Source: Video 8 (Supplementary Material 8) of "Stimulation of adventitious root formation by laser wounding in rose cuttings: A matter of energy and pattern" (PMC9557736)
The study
The authors use a CO2 laser to remove bark layers from leafy single-node rose cuttings, in strips along the base or rings around it, with or without the auxin IBA, and follow rooting.

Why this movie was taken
It follows one cutting of Rosa 'Tan09283' from experiment 1, laser-marked with two strips along the base (one on the axillary bud side, one opposite) at 5.9 J/cm2, with IBA (1 mg/L). The base hangs in an aerated hydroponic photobox and was photographed by a web camera under RGB LED light about every 2 h during a 28-day culture. No clock is printed; the exact interval between movie frames is unsure. No marker or stain is described, so colours should not be read as reporters. Single panel; printed scale bar 10 mm, but magnification may not be constant.

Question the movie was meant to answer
What, if anything, changes at the wounded strips and at the cut base during culture, when and where?

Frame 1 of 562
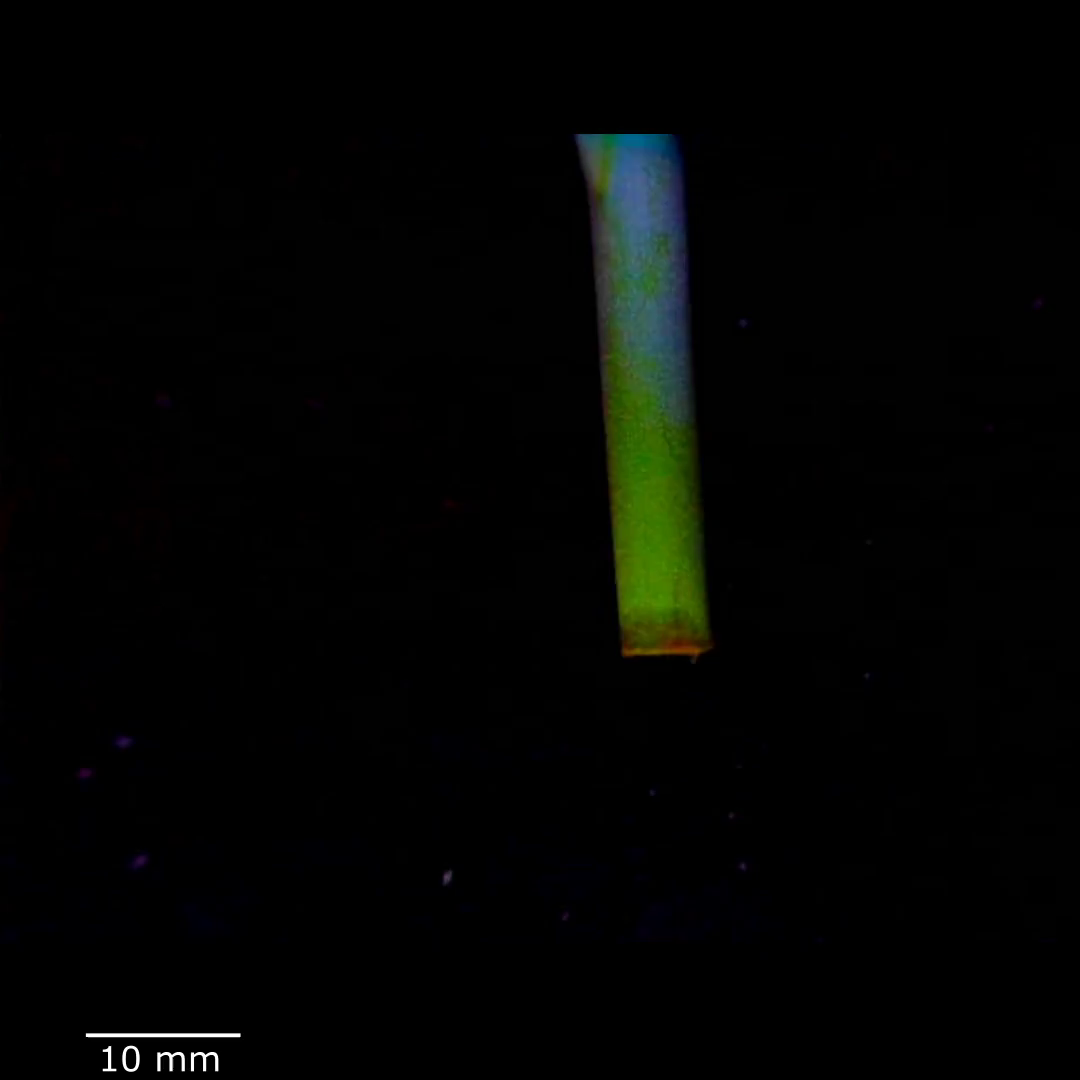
This is the base of a leafy rose cutting, a shoot piece that must rebuild a root system from stem tissue. Its leaf and axillary bud, outside the view, normally supply sugars and auxin, which moves down the stem through the polar transport stream and accumulates above the cut because it can go no further. In woody cuttings generally, wounding and auxin together prompt living cells in and near the cambium and phloem to divide, forming callus or organising root primordia that later break through the bark. The two laser strips remove outer bark, probably opening extra sites for IBA entry and wound signalling, and possibly easing root exit; the experiment asks whether these flanks respond differently from the cut end.

At the start, the cutting is still a smooth, straight-sided stem with a flat cut face, and neither callus nor roots are visible. The bark looks intact on the side facing us; the strips cannot be clearly identified, and may lie along the two flanks, seen edge-on. The lowest millimetres are already discoloured at the rim, which could be early oxidation of phenolics in damaged cells, though lighting may contribute. Elsewhere the bark shows no obvious sign of dying back.

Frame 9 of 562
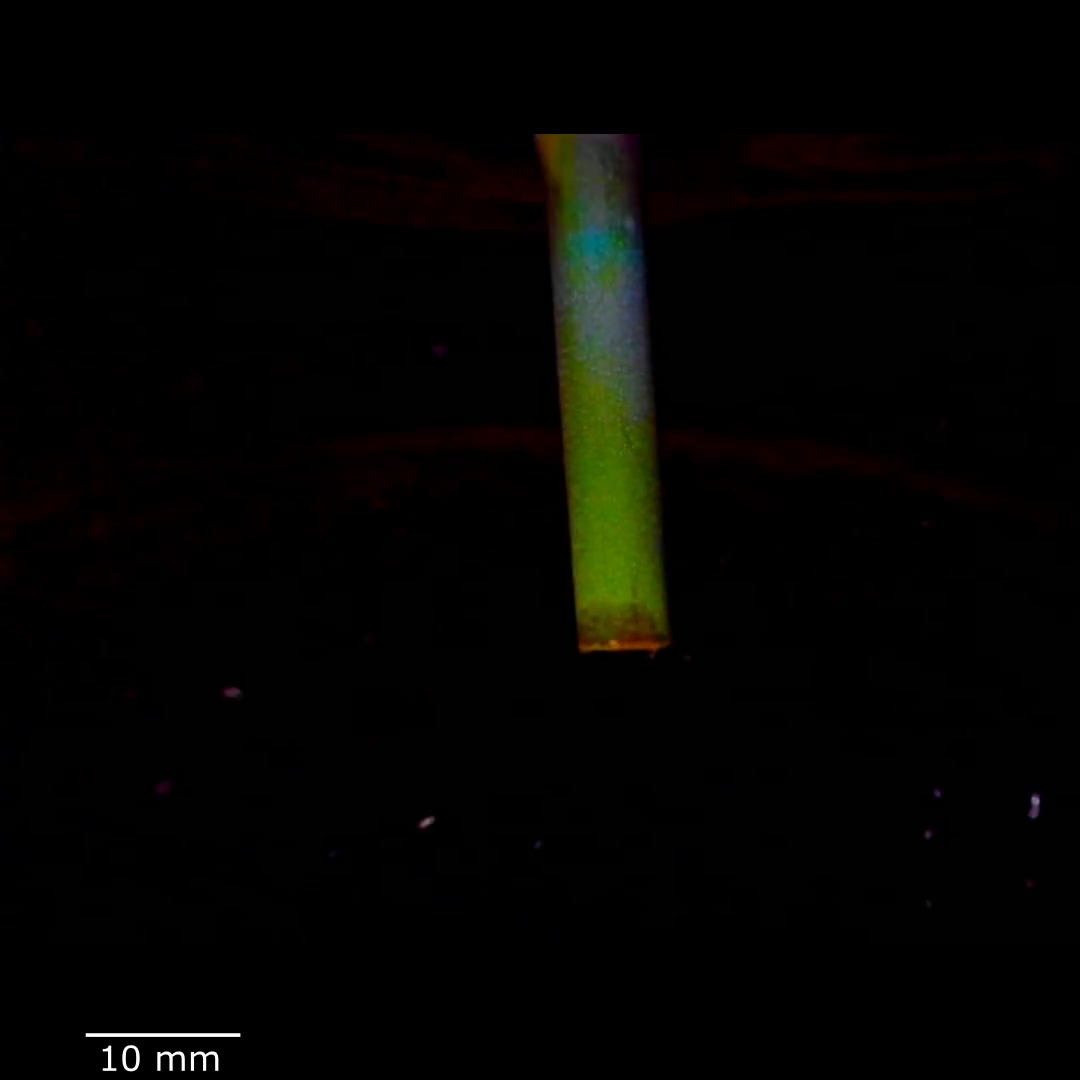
The cutting shows no visible growth over these first hours, probably about nine or ten. The cut face stays flat, the flanks stay straight, and no callus or root breaks the outline at the base or along either side. The whole stem has shifted and the lighting has changed, so its altered tint should not be read as bark physiology.

The discoloured band just above the cut keeps much the same height, with no clear advance up the stem. That fits damage confined to tissue near the cut rather than spreading dieback, although slow oxidation could be hidden by the lighting.

Such a quiet start is expected. In woody cuttings generally, the first day brings wound signalling, auxin build-up and sealing of damaged cells, and divisions near the cambium usually come later. Any such activity here would be internal and cannot be seen. The laser strips still cannot be identified, so their response cannot yet be compared with that of the cut end.

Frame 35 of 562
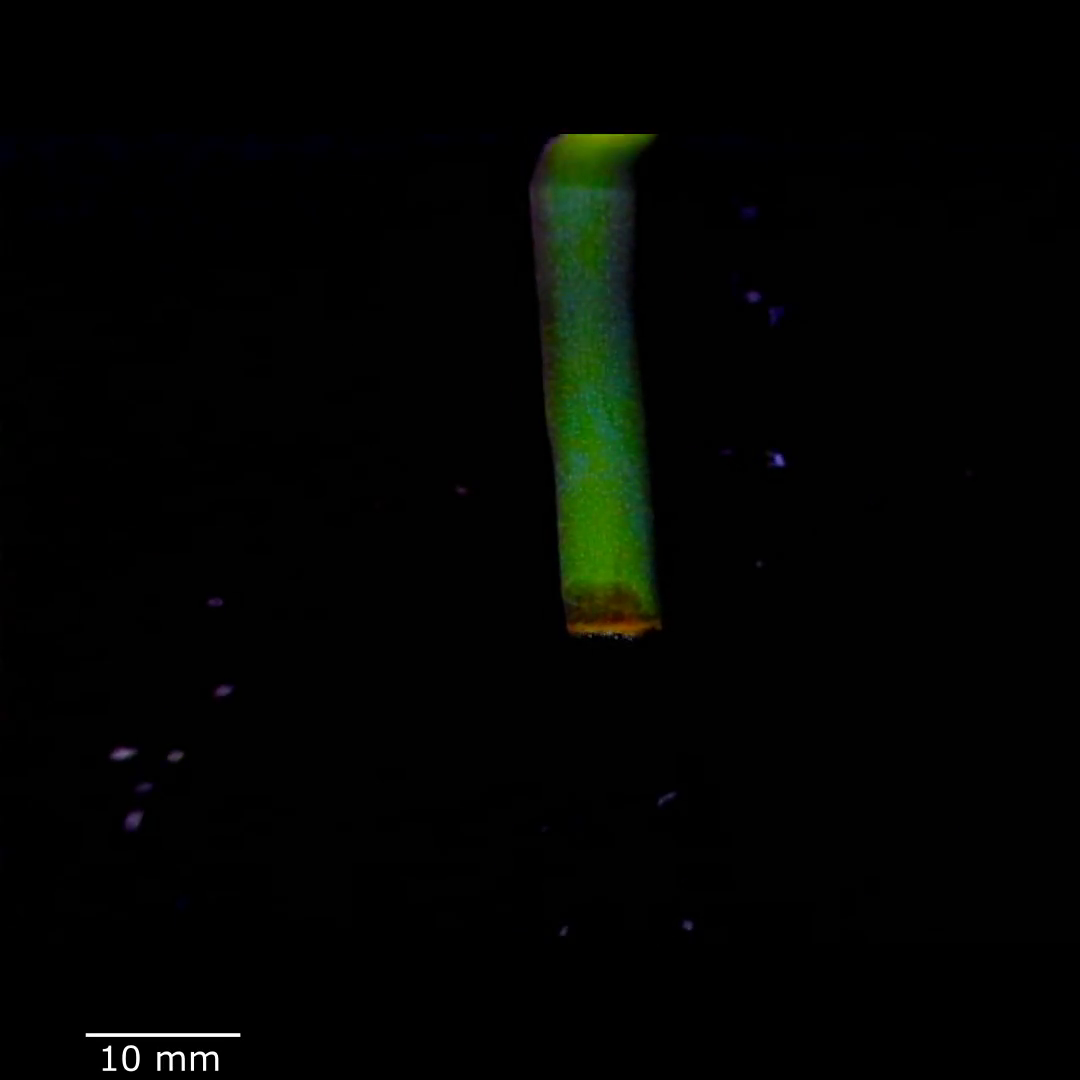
The cutting is probably walling off the damaged tissue at its cut end. The discoloured band above the cut has become darker and more sharply bounded, with an arched upper edge, yet it still reaches only about 3 mm up the stem. This suggests phenolic oxidation and cell death within a limited zone, probably with a suberised or lignified barrier forming behind it; changing light may add to the contrast.

From about frame 22, tiny bright beads appear along the cut face and persist, becoming more numerous by frame 35. They could be the first callus cells from the cambial ring, but at roughly one and a half days, trapped air bubbles or exudate are at least as likely in this aerated bath. Steady enlargement would favour callus.

One flank now shows a slight bend or step about 12–13 mm above the base, possibly an end of a laser strip, or just a changed viewing angle. No root or swelling has emerged there, so any primordium formation remains hidden.

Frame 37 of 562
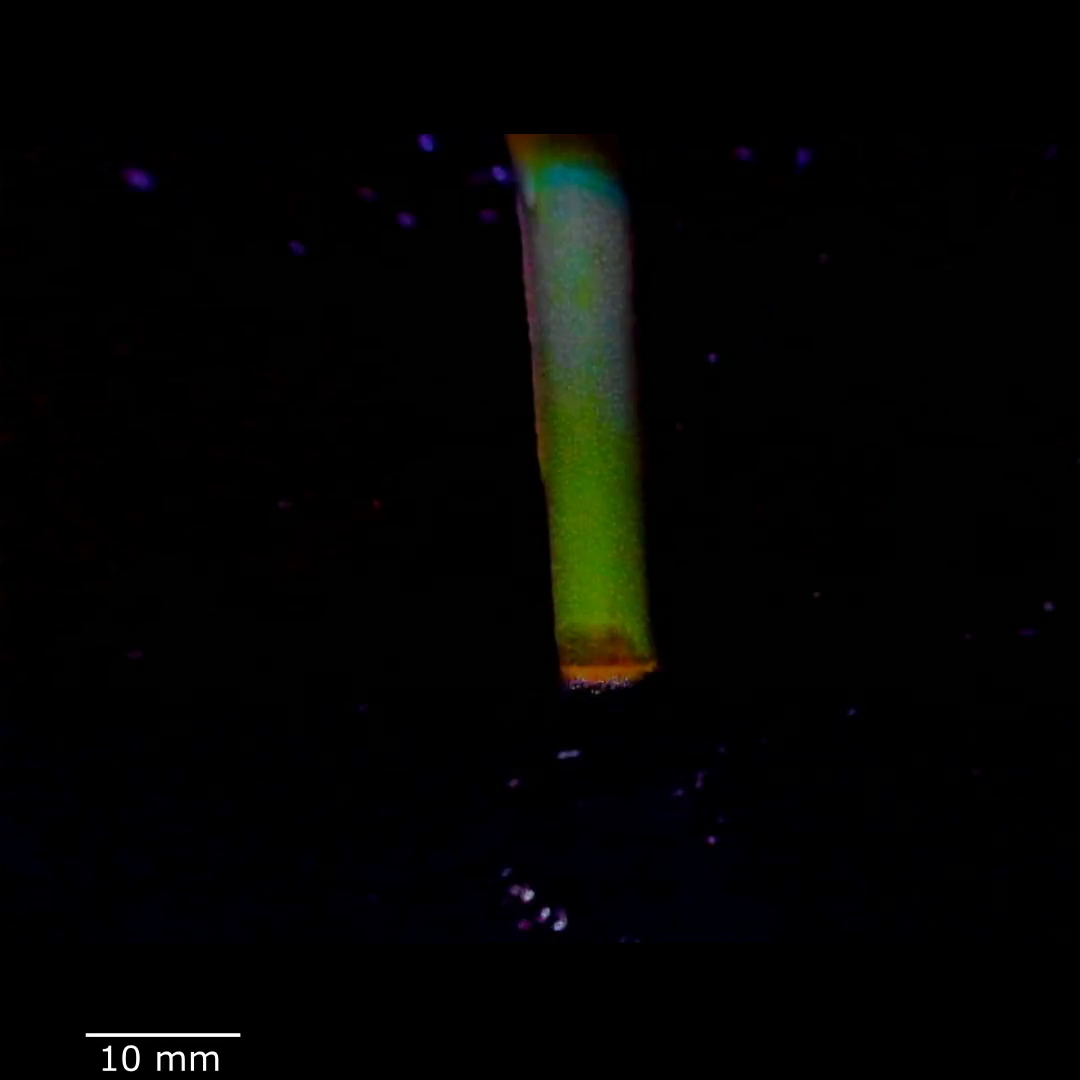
The cutting shows no clear growth in this short step, probably only a few hours. The whole stem hangs about 3 mm lower and its cut face is a little more exposed to view. The beads on that face now look like a denser fringe, but callus cells would hardly multiply that much so quickly. The better view, together with trapped bubbles or exudate, explains the change more easily, though early callus underneath remains possible.

The discoloured band keeps its height of about 3 mm, so the damage still appears confined to the cut end.

The step on one flank has moved down with the stem and stays about 12–13 mm above the base, so it is a real feature of the stem. A thin, pale, slightly scalloped margin now shows along the flank above it and ends there, while the bark below keeps a smooth edge. That margin is probably the tissue exposed by a laser strip, with the step as its lower end. No callus or root shows along that flank. Higher up, about 30 mm above the cut, a pale structure pointing down the stem comes into view with the new stem position; it is probably a prickle.

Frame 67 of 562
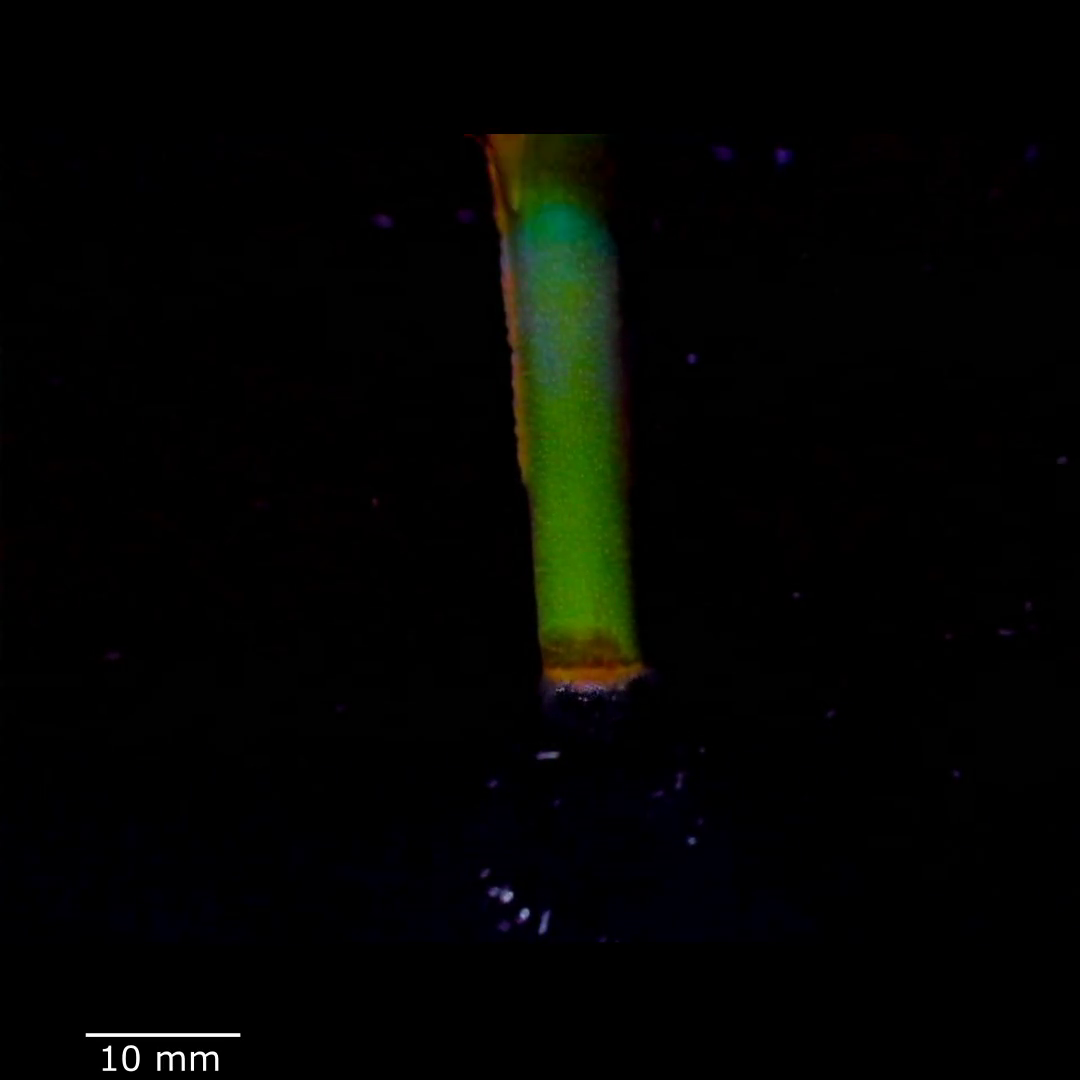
The wounded flank is probably beginning to make callus, at roughly three days. The thin margin above the step widens gradually into a raised, scalloped ridge that ends abruptly at the same point, about 12 mm above the cut, the lower end of the laser strip. Living cells exposed at the strip, in inner bark or near the cambium, are probably enlarging and dividing. The scallops could reflect uneven callus growth or the laser's own pattern. Slight stem rotation could exaggerate the widening, but the stem's sideways drift alone does not explain it. A fainter margin on the opposite flank at similar height may be the second strip.

The cut end lags: its damaged band stays about 3 mm high, and the beads have not become a solid swelling. The faint haze beneath could be exudate, microbes or bubbles. No roots have emerged.

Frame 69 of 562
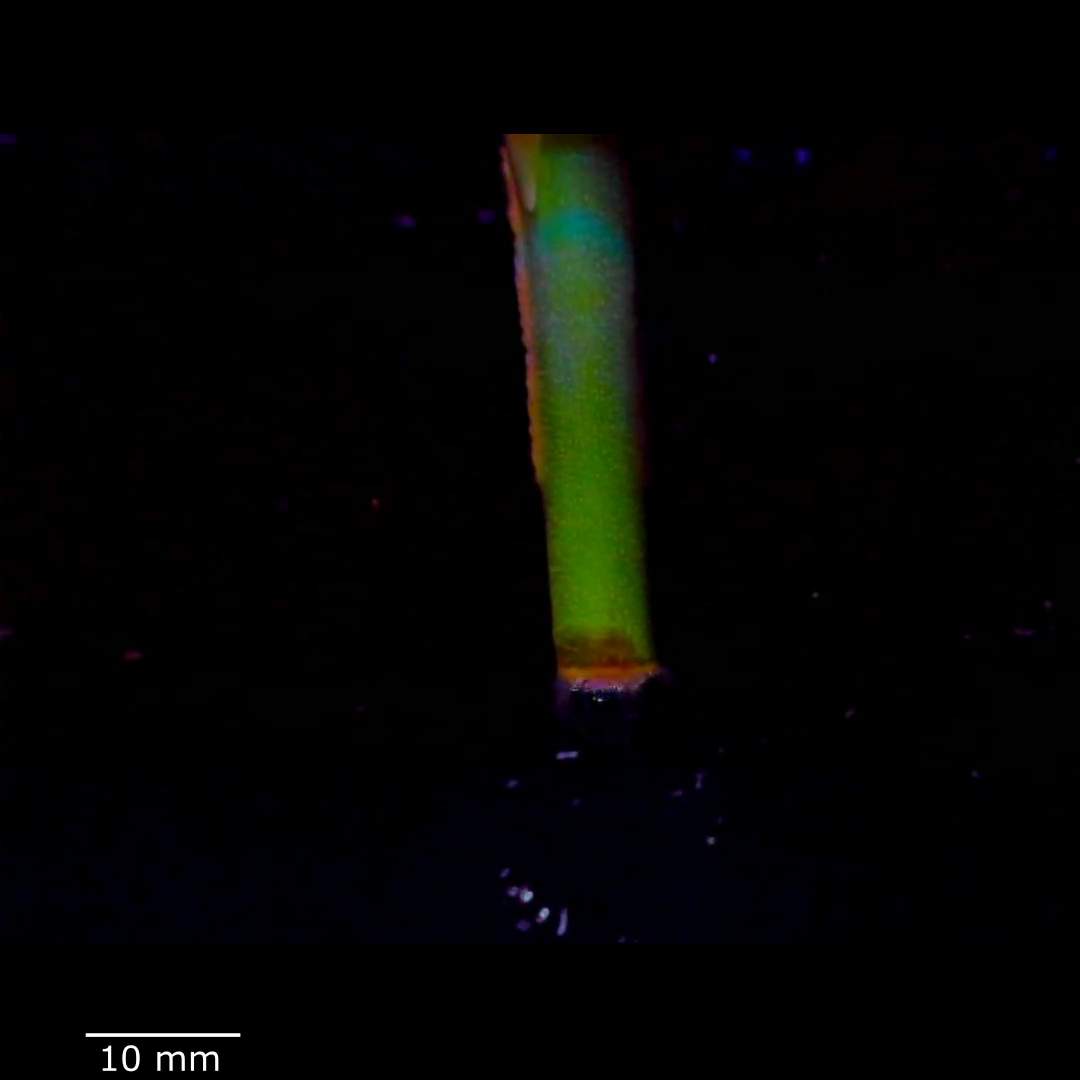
The cutting shows no visible growth in this step, probably only two to four hours, which is too short for dividing callus cells to add measurable bulk. Stem and surrounding specks shift sideways together, so the camera view moved and the stem did not bend.

The ridge on the wounded flank keeps its width, its scallops and its abrupt lower end about 12 mm above the cut, so it is a stable structure and not a product of one frame's lighting. Its scallops look fairly regular, which leans towards the laser's own pattern shaping the edge, with any callus swelling beneath it still unproven. The faint margin on the opposite flank persists too and fades out at a similar height, modestly strengthening the case for a second strip.

At the cut end, the damaged band stays about 3 mm high. The pale haze and beads beneath change no more than the lighting does, and no root has emerged.

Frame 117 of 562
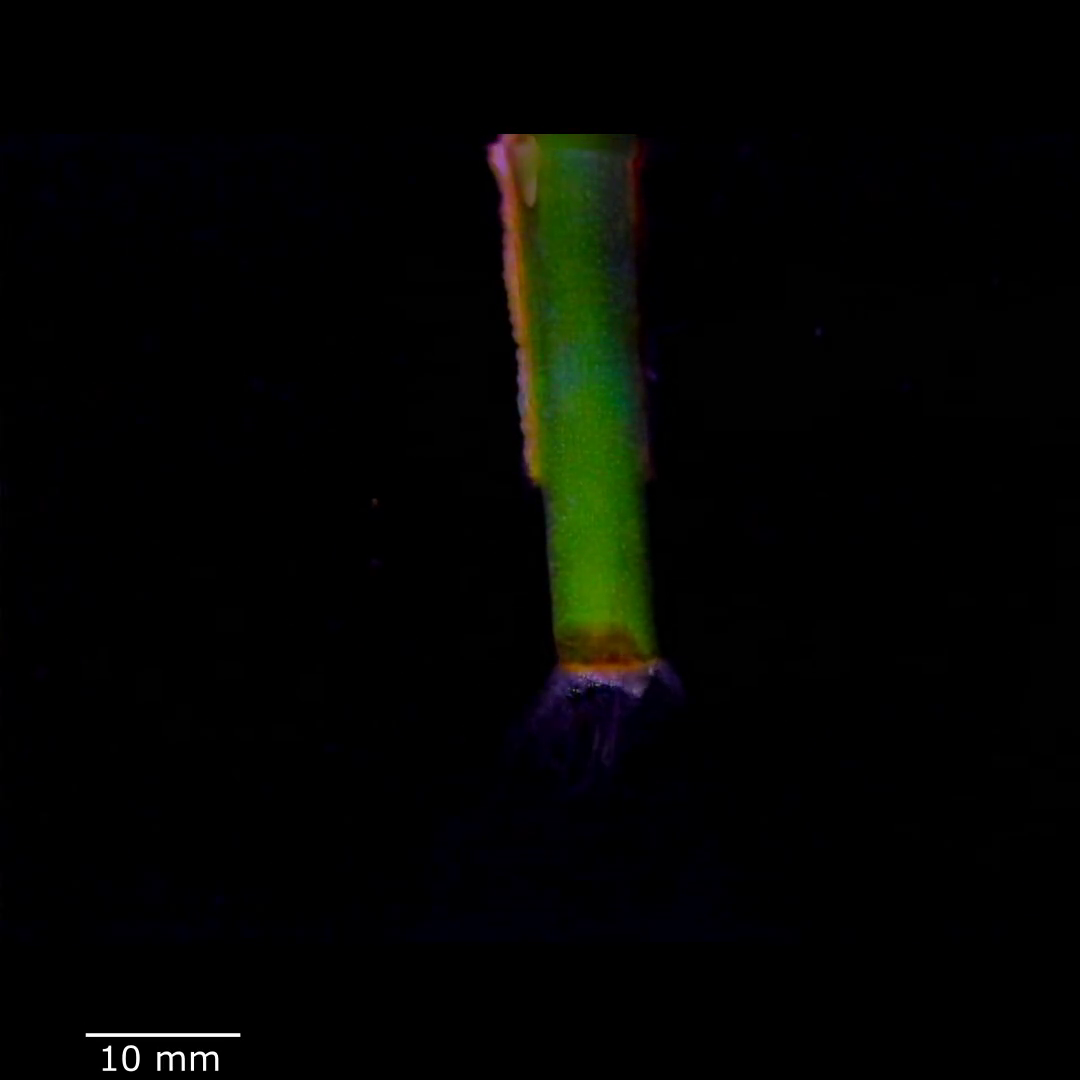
The cutting is now very probably building callus along both wounded flanks, at roughly five to six days. The first ridge thickens gradually and stands about 0.5–1 mm proud of the stem, while the bark just below keeps its outline. Rotation or laser pattern alone therefore cannot explain the change. A smaller ridge clarifies on the opposite flank, ending at the same height about 12 mm above the cut, as expected for the second strip. Cells in exposed inner bark or near the cambium are probably dividing, fed by leaf sugars and auxin; swelling or lifted bark edges may contribute. No root is visible.

The damaged band at the cut end stays about 3 mm high, so dieback is not spreading. Beneath it, haze becomes a fan of translucent strands several millimetres long. These lack the solid, tapered form of roots and are more likely microbial filaments or slime living on leaked sugars. The tinted band sliding down the stem is probably a lighting or waterline effect, not pigment transport.

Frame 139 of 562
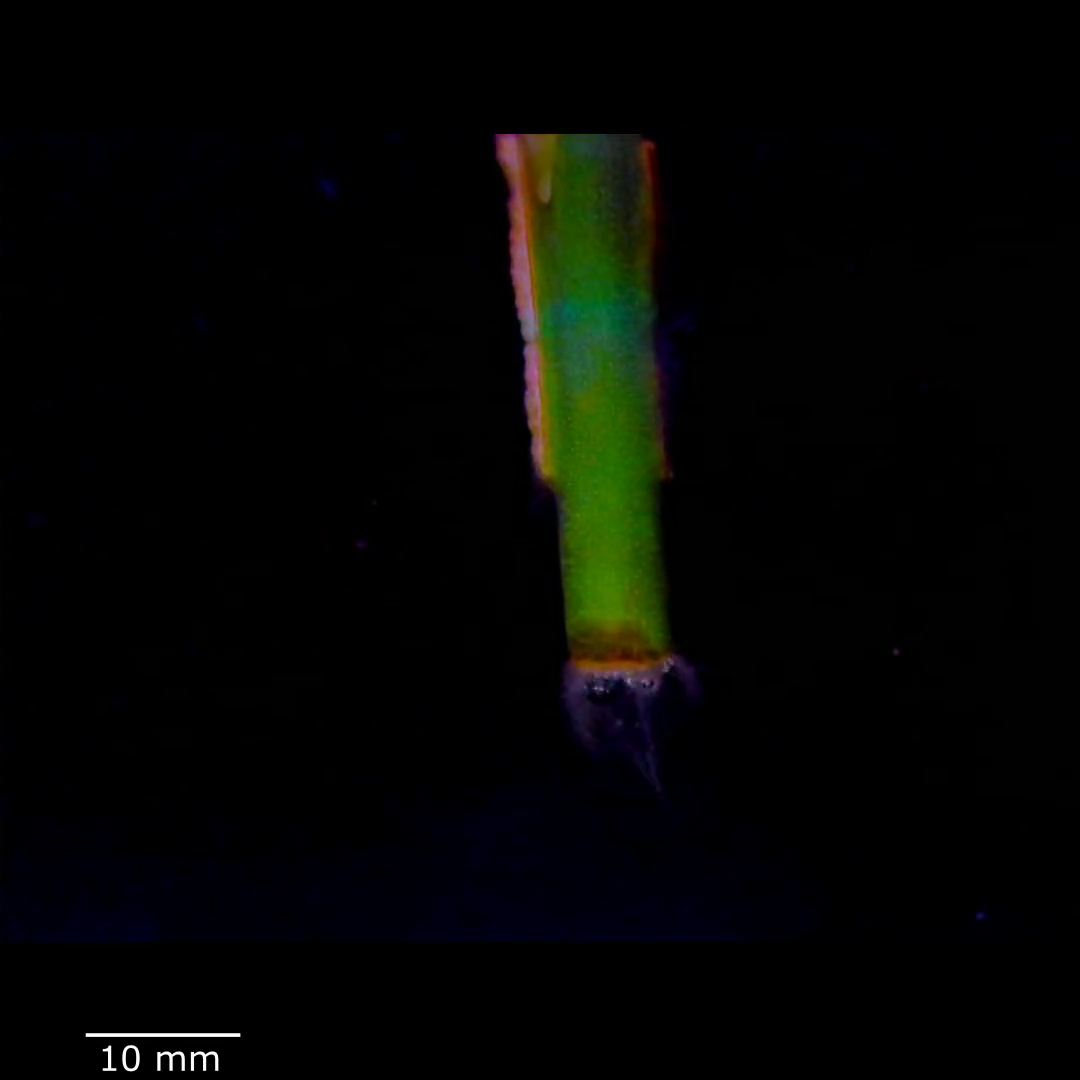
The callus along the wounded flanks is probably still growing, but slowly, over what is likely one to two days. On the first flank the pale outer layer becomes slightly broader and more continuous, and its scallops soften, as if enlarging cells were filling the laser-cut edge. Part of that change arrives abruptly with a shift in lighting, so the real gain is small. The opposite ridge stays thinner, though its lower end now forms a clearer step. Both still end about 12 mm above the cut, so the response remains confined to the strips. No root tip breaks through; any primordia would still be internal.

At the cut end, the damaged band holds at about 3 mm. The strands beneath it swing, spread and gather into a point between frames. Such limp movement in the aerated solution strengthens the case for microbial slime over roots. The rounder, shifting beads among them now look more like trapped bubbles than callus. Faint haze beside both strips could be similar film on leaking wounds.

